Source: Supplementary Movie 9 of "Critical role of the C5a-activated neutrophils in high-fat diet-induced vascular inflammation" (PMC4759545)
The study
The authors feed mice a high-fat diet and use intravital microscopy to look at leukocytes on the inner surface of the femoral artery, testing which blood cells and signals are involved.

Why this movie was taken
It is the treated half of a cell-depletion test. A wild-type C57BL/6 male mouse, on high-fat diet from 7 weeks of age, was injected intraperitoneally with anti-Ly-6G antibody (clone 1A8, 250 µg) on days 22 and 24 of the diet to deplete neutrophils, and filmed on day 28 under anaesthesia. The control, Movie 10, is a mouse given control IgG. Single greyscale panel: the left femoral artery at the level of the epigastric branch, 20x water-immersion objective. The fluorescence is Rhodamine 6G, injected into the right femoral vein, a dye commonly used to make leukocytes visible. The methods state 1 min recordings at 5 frames per second; this file has 60 frames, so its frame interval is uncertain. No scale bar or clock is visible.

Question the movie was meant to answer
How do leukocytes interact with the artery wall (rolling or adhering) in a high-fat-diet mouse treated to deplete neutrophils, compared with the IgG control?

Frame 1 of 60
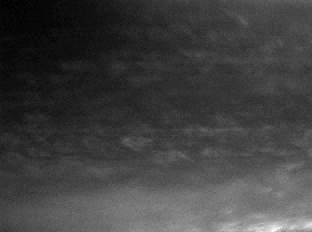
The femoral artery carries fast, pulsing blood past a single layer of endothelial cells, and that high shear normally keeps leukocytes off its wall. In other inflamed vessels, activated endothelium displays selectins that catch leukocytes so they roll, and chemokines then switch on integrins that hold them firmly. The experiment asks how much of this contact, after four weeks of high-fat diet, depends on neutrophils, which the anti-Ly-6G antibody should have removed while leaving most monocytes and lymphocytes in circulation. Rhodamine 6G collects in mitochondria, so it labels leukocytes of every type, along with platelets and some wall cells, and cannot by itself show which cells remain.

In this frame the artery wall carries no clearly distinguishable, bright, rounded leukocyte. The dye instead picks out faint patches and thin streaks, mostly drawn out along one axis, probably the vessel's long axis; these may be endothelial or other wall cells, though blurred or moving blood cells could contribute. The brighter band along one edge is probably stained tissue beside the vessel. The wall therefore looks sparsely occupied, as neutrophil loss would predict, but one dim frame cannot exclude rolling or out-of-focus cells, and only the IgG control can tie this to depletion.

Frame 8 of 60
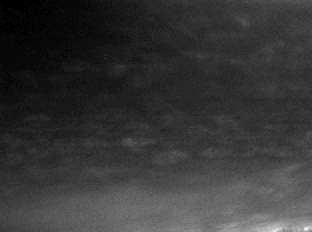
Blood keeps streaming past the wall, and no leukocyte can be followed rolling or newly arresting on it. The elongated patches hold their positions through the interval, wavering only slightly, perhaps with the pulse. Their persistence, faintness and alignment fit endothelial or other wall cells that took up Rhodamine 6G, although flattened, attached leukocytes cannot be ruled out.

The thin streaks behave differently, which separates two things the first note grouped together: the long line present at the start is gone, and others appear briefly on different tracks along the vessel. These are probably labelled leukocytes or platelets carried so fast that each smears into a line during one exposure. A rolling cell, slowed by brief selectin bonds, should instead show as a compact body advancing along the wall over several frames. One small compact spot does show, but only in frame 2: perhaps a platelet or cell that slowed near the wall for less than a frame. So dye-labelled cells probably still circulate and at most touch the wall fleetingly, consistent with neutrophil loss, though the interval is short.

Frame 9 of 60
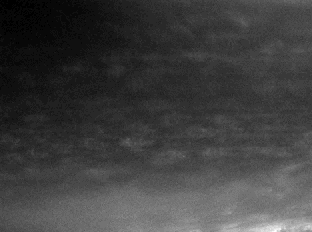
The artery wall did not visibly gain or lose an attached leukocyte over this single frame step. The stained patches stay in nearly the same arrangement, shifting together by a small amount along the vessel and softening slightly. A shared shift like this is what the whole wall would do as it moves with the pulse or breathing, whereas a rolling leukocyte should advance relative to its neighbours as its selectin bonds break and re-form. This modestly strengthens the view that the patches belong to the wall, though firmly adherent cells would ride with it too.

The fine line beside the brightest patch has faded, and faint streaks lie along other tracks. That weakly supports dye-labelled cells passing too fast to be caught, but these streaks are close to the noise. One step is also too short to exclude slow rolling, so the case for sparse contact after neutrophil depletion is essentially unchanged.

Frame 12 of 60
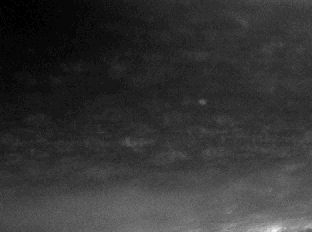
A dye-labelled blood cell has probably just slowed at or near the artery wall, the first candidate for contact in this movie. A compact, rounded body stands out in the current frame on a stretch of wall that was empty one frame earlier, and no such body approached step by step along that track. It therefore probably arrived with the fast stream or came into focus, then moved little enough during the exposure to look round rather than smeared. Selectin bonds catching a leukocyte would do this, as would a cell passing close to the wall during the slow phase of the pulse, or a platelet clump. Whether it stays, creeps or vanishes will separate arrest, rolling and passage.

Rhodamine 6G cannot say whether it is a monocyte, lymphocyte or surviving neutrophil. The stained patches hold their places, dimming with the whole field, so their fading is not detachment.

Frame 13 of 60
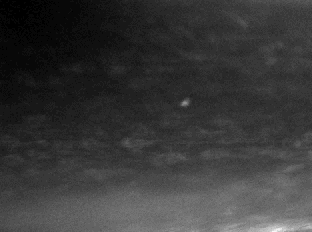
A dye-labelled blood cell is probably rolling along the artery wall, the first good candidate for rolling in this movie. The compact body seen one frame ago has apparently advanced about two of its own diameters along the vessel's long axis, while the stained wall patches stayed in place, so it moved relative to the wall and had not firmly arrested. Free arterial blood should carry a cell out of view or smear it into a streak. Such slow travel fits brief bonds, probably through selectins, that form at the cell's leading edge and break behind it under shear, without integrins locking it down.

The cell is also brighter and slightly irregular, perhaps because it has come nearer focus, turned or deformed. Two positions cannot exclude two different cells, or a platelet clump drifting near the wall. If it is a leukocyte, depletion has not abolished contact: a monocyte, lymphocyte or surviving neutrophil could be responsible.

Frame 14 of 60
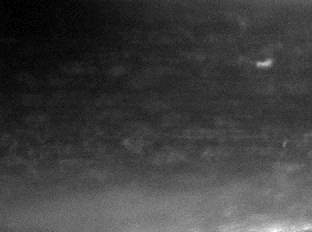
The artery wall has not kept hold of its candidate roller: the spot where it lay is empty, and nothing compact sits a short step further on, where steady rolling would have taken it. It was probably released into the stream or left focus, so its contact lasted at most about two frames and free passage near the wall fits as well.

A brighter, elongated body now lies far back along the vessel, against the direction of that cell's last step and well to one side. It is therefore probably a different cell that has just slowed near the wall or come into focus. Its length suggests smearing by motion, although two touching cells or a platelet-containing clump would look similar. A fainter spot lies ahead of it on nearly the same track and may be the same cell at a second moment of the exposure, or a neighbour.

A smaller, dimmer body nearer the vessel edge, only a faint smudge one frame ago, has moved a short way in the same direction as the first cell's step; it could be a platelet or a small leukocyte. The stained wall patches largely hold their places, so wall motion does not explain these changes. Labelled cells come near the wall, but none has yet shown lasting adhesion.

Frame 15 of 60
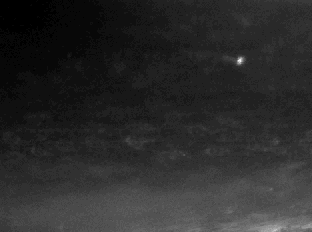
A dye-labelled blood cell, probably a leukocyte, is in slow contact with the artery wall. The elongated body seen one frame ago has become compact and rounded and lies about three cell diameters further along nearly the same track, just where a fainter spot lay ahead of it before, while the stained wall patches keep their places. One cell is therefore the simplest reading: it moved without arresting, too slowly for free arterial flow, as rolling on short-lived selectin bonds would. Its rounder outline suggests less smearing during this exposure. Its faint tail points ahead, along its travel, so it is more likely the start of the next jump than a tether trailing behind.

This step runs the same way along the vessel as the earlier candidate roller's, which fits both cells being pushed by the same flow. The smaller body nearer the vessel edge has also advanced in that direction, by about one diameter, so it too is moving near the wall, unattached or only weakly held. Contact persists in this treated mouse, but either body could be any leukocyte type or include platelets.

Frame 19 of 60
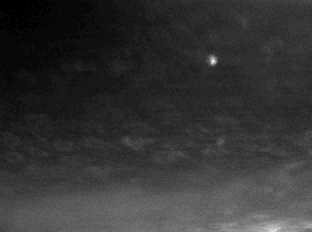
A dye-labelled cell, probably a leukocyte, is rolling and slowing on the artery wall, the strongest contact so far because one compact body can be followed at every step. It keeps one direction along the vessel, covering roughly 1.3 cell diameters at first and only about 0.2 in the last step, while the wall patches stay in place. It has become rounder as it slowed.

The smaller, dimmer body on its separate track can now be followed too. It travels the same way, starts faster, at about two to three cell diameters per frame, and slows over the same frames. Accumulating bonds, then integrin engagement, could brake each cell, but their shared slowing suggests falling near-wall flow, perhaps an undersampled pulse. Neither has proved firm adhesion: resumed movement would favour rolling, staying put would favour arrest. Contact therefore probably persists after anti-Ly-6G treatment, though the dye cannot distinguish other leukocytes from surviving neutrophils.

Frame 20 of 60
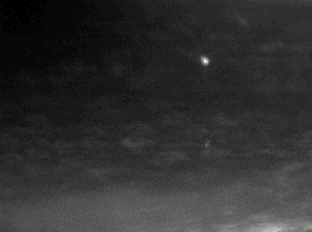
The dye-labelled cell, probably a leukocyte, is rolling on the artery wall and had not arrested: after nearly stopping it has moved on, by about three quarters of its diameter in the same direction, while the wall patches barely shift. Slowing and then resuming is how a cell behaves when selectin-type bonds break and re-form under shear. This weakens the idea in my last note that integrins were locking it down, at least for this cell so far.

The dimmer body on the other track has also sped up, travelling nearly twice as far. Two separated cells slowing and then quickening together fits a shared change in near-wall flow, probably the pulse, better than independent adhesion events. Their unequal steps suggest that the dimmer one is held by fewer bonds or travels farther from the wall; it could be a platelet. Some rolling therefore probably survives anti-Ly-6G treatment, but firm adhesion remains undemonstrated, and the rolling cell's type is unknown.

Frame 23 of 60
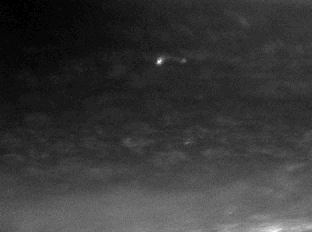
The dye-labelled cell, probably a leukocyte, is rolling along the artery wall in uneven, jerky steps, as selectin-type bonds would allow by holding briefly and then giving way under shear. It keeps its direction, advancing about 1.5, then 0.9, then 2.6 of its own diameters while the wall patches stay in place.

In the current frame a faint arc links the cell to a small spot behind it, almost exactly where the cell lay one frame earlier. The simplest reading is that the cell paused there early in the exposure, then jumped, although blended frames would look similar. A membrane tether, which neutrophils rolling at high shear can pull, or a trailing platelet is also possible.

The dimmer body slows during the brighter cell's jump, so the shared-pulse explanation I favoured does not cover this step; local bond rupture probably contributes. Rolling in this treated mouse is now better supported, but neither body has firmly arrested, and the cell type remains unknown.

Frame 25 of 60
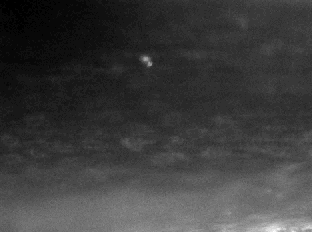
The dye-labelled cell, probably a leukocyte, is still rolling but braking again: it advances about one cell diameter, then about half, while the wall patches hold their places. A small companion spot appears behind it and then at its flank, nearly as bright as the cell. Each time the spot lies within about half a diameter of where the cell lay one frame earlier, and it has closed up as the cell's steps have shortened. That favours the reading of an imprint: one cell that holds, slips forward and holds again within a single exposure, as bonds giving way and re-forming, or a pulse of flow, would make it do.

The spot sits slightly to one side of the cell's earlier place, which could be small sideways motion of the vessel with the pulse. A bound platelet or a smaller second cell travelling with it is less likely but not excluded; no tether is now visible.

The dimmer body keeps moving the same way and blurs almost into the wall patches, without proving arrest. Rolling in this anti-Ly-6G-treated mouse thus continues, still without demonstrated firm adhesion.

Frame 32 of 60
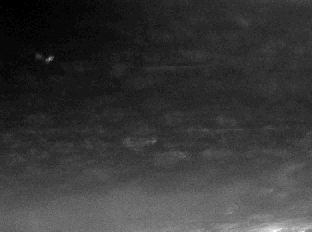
The dye-labelled cell, probably a leukocyte, rolls on after a brief hold: it barely moves for one frame, then travels two to three cell diameters per frame, and finally slows to about one and a half, while the wall patches stay near their places. Hold, release and renewed braking fit selectin-type bonds breaking and re-forming, with the pulse probably setting some of the rhythm.

The doubled image supports this. The two spots draw about three diameters apart when the steps are long and close up when they shorten, and the rear spot in each frame lies almost where the forward one lay before. One cell that rests, jumps and rests again within a single exposure explains this far better than two cells whose spacing happens to match each step. A small recurring sideways offset probably reflects vessel motion, but leaves a faint possibility of two. The pair should be counted as one roller.

Meanwhile the dimmer body has slowed to about a quarter of a diameter per frame and is creeping onto the edge of the brightest wall patch, even as the bright cell makes its longest jumps. Bulk flow alone would not part them so strongly, so the dim body is probably held more tightly. A thin streak elsewhere is probably a labelled cell in free flow. Rolling persists after anti-Ly-6G, without demonstrated firm adhesion.

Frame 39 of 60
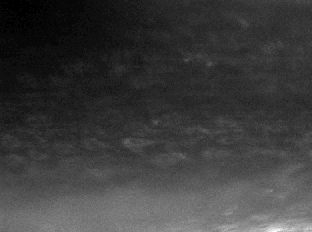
The dye-labelled cell, probably a leukocyte, rolls at about one cell diameter per frame, slower and steadier than before, then is pulled out into a streak at the edge of the view and is gone one frame later. It never arrested; the streak shows that it sped up, as when its last bonds fail or a pulse arrives. Until then the faint image ahead of it kept marking where it would lie next, as one pausing and jumping cell would.

The dimmer body that had been creeping on its own track crosses the brightest wall patch, accelerating from about half a diameter to two diameters per frame, and is no longer distinct. So part of that patch's signal was this moving body, a small leukocyte or platelet held for many frames without arresting.

Above that patch, a new small body nearly halts for about two frames, then creeps on by about half its width: the best candidate yet for a pause, but too brief to call firm adhesion. Near the bright cell's lane, another faint body has crept less than a diameter per frame for several frames and now shows as two dots, probably one cell caught before and after a jump. Contact therefore still recurs after anti-Ly-6G, though these smaller bodies could be platelets.

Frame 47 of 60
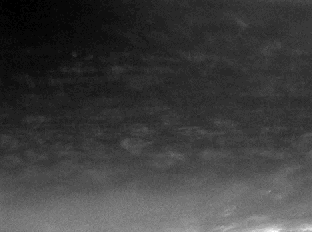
The small body that looked paused above the brightest wall patch has lost its hold, so this was transient contact, not firm adhesion. It stayed within about a body width, then a streak extended ahead of it along the vessel, its signal faded, and the site is now empty. Weak bonds giving way under shear would do this, although a second cell could have made the streak.

On another track, the two faint dots seen last time were probably one dye-labelled cell, doubled by exposure or frame blending. One main body continues from them in the direction of that streak, slows briefly, then covers about two to three of its diameters per frame while the wall patches stay near their places. It dims toward the darker edge of the view without stopping. That is compatible with fast rolling on sparse, selectin-type bonds, but the steady pace also fits drifting in slow near-wall flow, and its small size leaves a platelet possible. Contact after anti-Ly-6G treatment still appears brief and sparse.

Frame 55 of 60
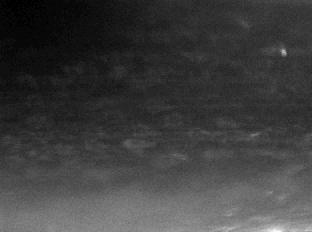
A new dye-labelled cell, probably a leukocyte, appears to be rolling on the artery wall. Absent a few frames ago, its bright, compact body moves about one diameter in the latest step while the wall patches barely shift. Its sudden appearance suggests capture from the stream or arrival in focus. A smaller body nearer the wall patches travels the same way, but then speeds up and stretches, covering several diameters in that step. A shared pulse alone does not explain such unequal motion; looser bonding or a position farther into the flow probably contributes, and the smaller body could be a platelet.

The faint cell followed last time slowed to below about one diameter per frame, jumped several and disappeared. This undercuts the steady drift I proposed and fits braking and release better, though pulsing flow could contribute. A short streak that came and went near the brightest patch was probably a passing cell. Rolling still occurs after anti-Ly-6G, but no firm adhesion is shown.

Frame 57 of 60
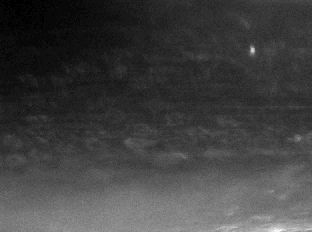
The newly arrived dye-labelled cell, probably a leukocyte, is still rolling, but the wall is holding it less tightly. It advances about two, then two and a half of its own diameters, against about one before, while the wall patches stay almost in place. It first stretches along its path, then becomes compact again. Stretching probably reflects travel during the exposure, and the return to compactness a brief slowing or hold, as when selectin-type bonds break and re-form. Shear could also deform the cell, and the pulse could set this rhythm without bonds.

The smaller body is gone after its jump, so it was swept away or left focus rather than arresting. Another small body has just appeared upstream on nearly the same track. Because that lies against the shared direction of travel, it is probably a new leukocyte or platelet. Brief contacts thus keep recurring after anti-Ly-6G, with no firm adhesion shown.

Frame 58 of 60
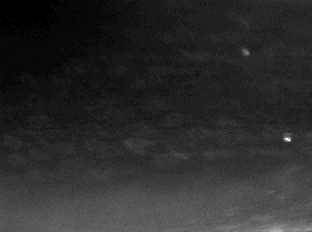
The dye-labelled cell, probably a leukocyte, is braking on the artery wall: it advances only about one of its own diameters, against about two and a half in the step before, while the wall patches stay in place. It has not arrested. New selectin-type bonds could slow it this way, as could a weaker phase of the pulse.

The small body that had just appeared on the other track now travels the same way, by roughly one to one and a half diameters, and has become compact and nearly three times brighter relative to the wall. It therefore probably slowed or came nearer focus at the wall, and it now looks more like a second rolling leukocyte than a platelet, though a platelet clump remains possible. Similar slow steps in two separated cells fit a shared lull in near-wall flow, with bonds perhaps adding drag.

The whole field dims only because the display is scaled to this brighter cell, so the first cell's apparent dimming is mostly not its own and does not show detachment. Slow contact still occurs after anti-Ly-6G, without demonstrated firm adhesion.

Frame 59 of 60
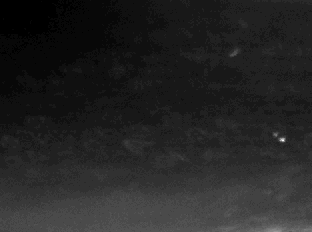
The dye-labelled cell last seen braking, probably a leukocyte, keeps rolling, advancing about one and a half of its diameters and stretching again, while the wall patches drift only slightly. The wall has slowed it without arresting it.

On the other track, the bright cell creeps about half a diameter, and a fainter spot now lies ahead of it and to one side, where a faint cap already sat one frame ago. The earlier bright roller threw the same kind of image, ahead and offset to the same side, and that image marked where the cell would lie next. So this is probably one leukocyte again, resting for most of the exposure and then slipping forward, as selectin-type bonds giving way under shear would allow. A platelet or second leukocyte moving just ahead remains possible, so the pair should not be counted as two rollers.

Because the two tracks' steps now differ, a shared lull in flow explains less than I suggested. Firm adhesion after anti-Ly-6G is still not shown.

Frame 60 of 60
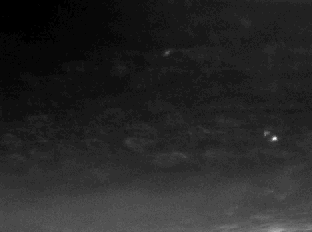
The wall has probably lost its hold on the first dye-labelled cell, likely a leukocyte. Its former place is empty, and a compact body lies some eight to ten diameters further along nearly the same track. If it is the same cell, its bonds broke, the stream carried it, and it slowed or was briefly recaptured; a faint trail behind it fits this, though a different cell is possible. The cell on the other track moves only about one diameter and the wall patches barely shift, so the pulse alone does not explain the leap.

That second cell now lies almost exactly where the fainter spot was one frame ago, and a new faint spot has appeared ahead of it with nearly the same offset. This supports one cell that rests and then slips forward within each exposure; two bodies would have to keep a spacing that happens to equal the step. It is therefore probably a single roller, still moving.

The movie ends with sparse, slow contacts after anti-Ly-6G and no demonstrated firm adhesion. Cell type remains unknown, and only the IgG control can show whether depletion reduced contact.

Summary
Arterial flow normally sweeps leukocytes past the endothelium. In other inflamed vessels, selectins catch them into rolling and activated integrins can then hold them. Here Rhodamine 6G labels leukocytes of any type, platelets and probably wall cells. Times are frame numbers because the interval is uncertain.

In frames 1–11 the wall carried only faint, persistent patches, one compact spot in frame 2, and thin streaks that were probably cells in fast flow. A compact body moved along the wall at frames 12–13 and was gone by 14. From frame 14 one bright cell, probably a leukocyte, travelled the same way in uneven steps, nearly stopping at 19, resuming at 20, jumping at 23 and 27–29, and streaking out of view at 36. A dimmer body rolled on a second track from about 13 to 36, slowing to about a quarter of a cell diameter per frame near frames 26–33. Another small body nearly halted at 36–42, then left by 44. Further cells rolled at about 35–53 and from 53, the last probably breaking free at 60. One more was still moving at the end. The stop-and-go motion fits short-lived bonds, with the pulse probably contributing.

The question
After anti-Ly-6G treatment a few labelled cells still roll, typically one or two at a time, and none holds the same spot for more than about three frames. Earlier femoral-artery work with this kind of preparation counts a cell as adherent only if it stays still for 3 s (PMC3098847); the slowest bodies here kept creeping.

The IgG control, Movie 10, looks very different: about 14 compact bodies per frame against about 1.5 here, and at least seven sites occupied for 15 frames or more against none. That supports neutrophils supplying most of the contact, above all the lasting adhesion. It is one mouse per condition, and focus and field differ, so the counts are only a guide. This movie cannot identify the remaining rollers or confirm depletion. In other work some neutrophils, newly released from the marrow, remain after anti-Ly-6G (PMC7265525), so survivors are possible, as are monocytes, lymphocytes and platelets.

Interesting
Rolling cells often appear twice in one frame (23–34, 45–49, 53–55, 59–60), and the forward image marks where the cell lies next. Each is probably one cell that rests, jumps and rests again within an exposure, which would make the jumps much shorter than a frame. Confidence is fairly high. In flow chambers, breaking a single tether makes a rolling neutrophil jump forward (PMC4928115); a pulse of flow could do the same. Faster, ECG-synchronised imaging with P-selectin or PSGL-1 blockade could separate them.

Two separated cells slowed and quickened together at frames 16–20, but at 27–29 one jumped two to three diameters per frame while the other barely crept. Local bonds probably matter as well as the pulse. Confidence is moderate.

Most rolling bodies use two rough lanes (frames 14, 23, 55 and 60). Endothelium there may display more selectin, or flow near the branch may steer cells there. Confidence is low, because few cells passed and a curved wall may be in focus only in strips. Mapping many tracks across focal planes, with labelled anti-P-selectin, would test this.

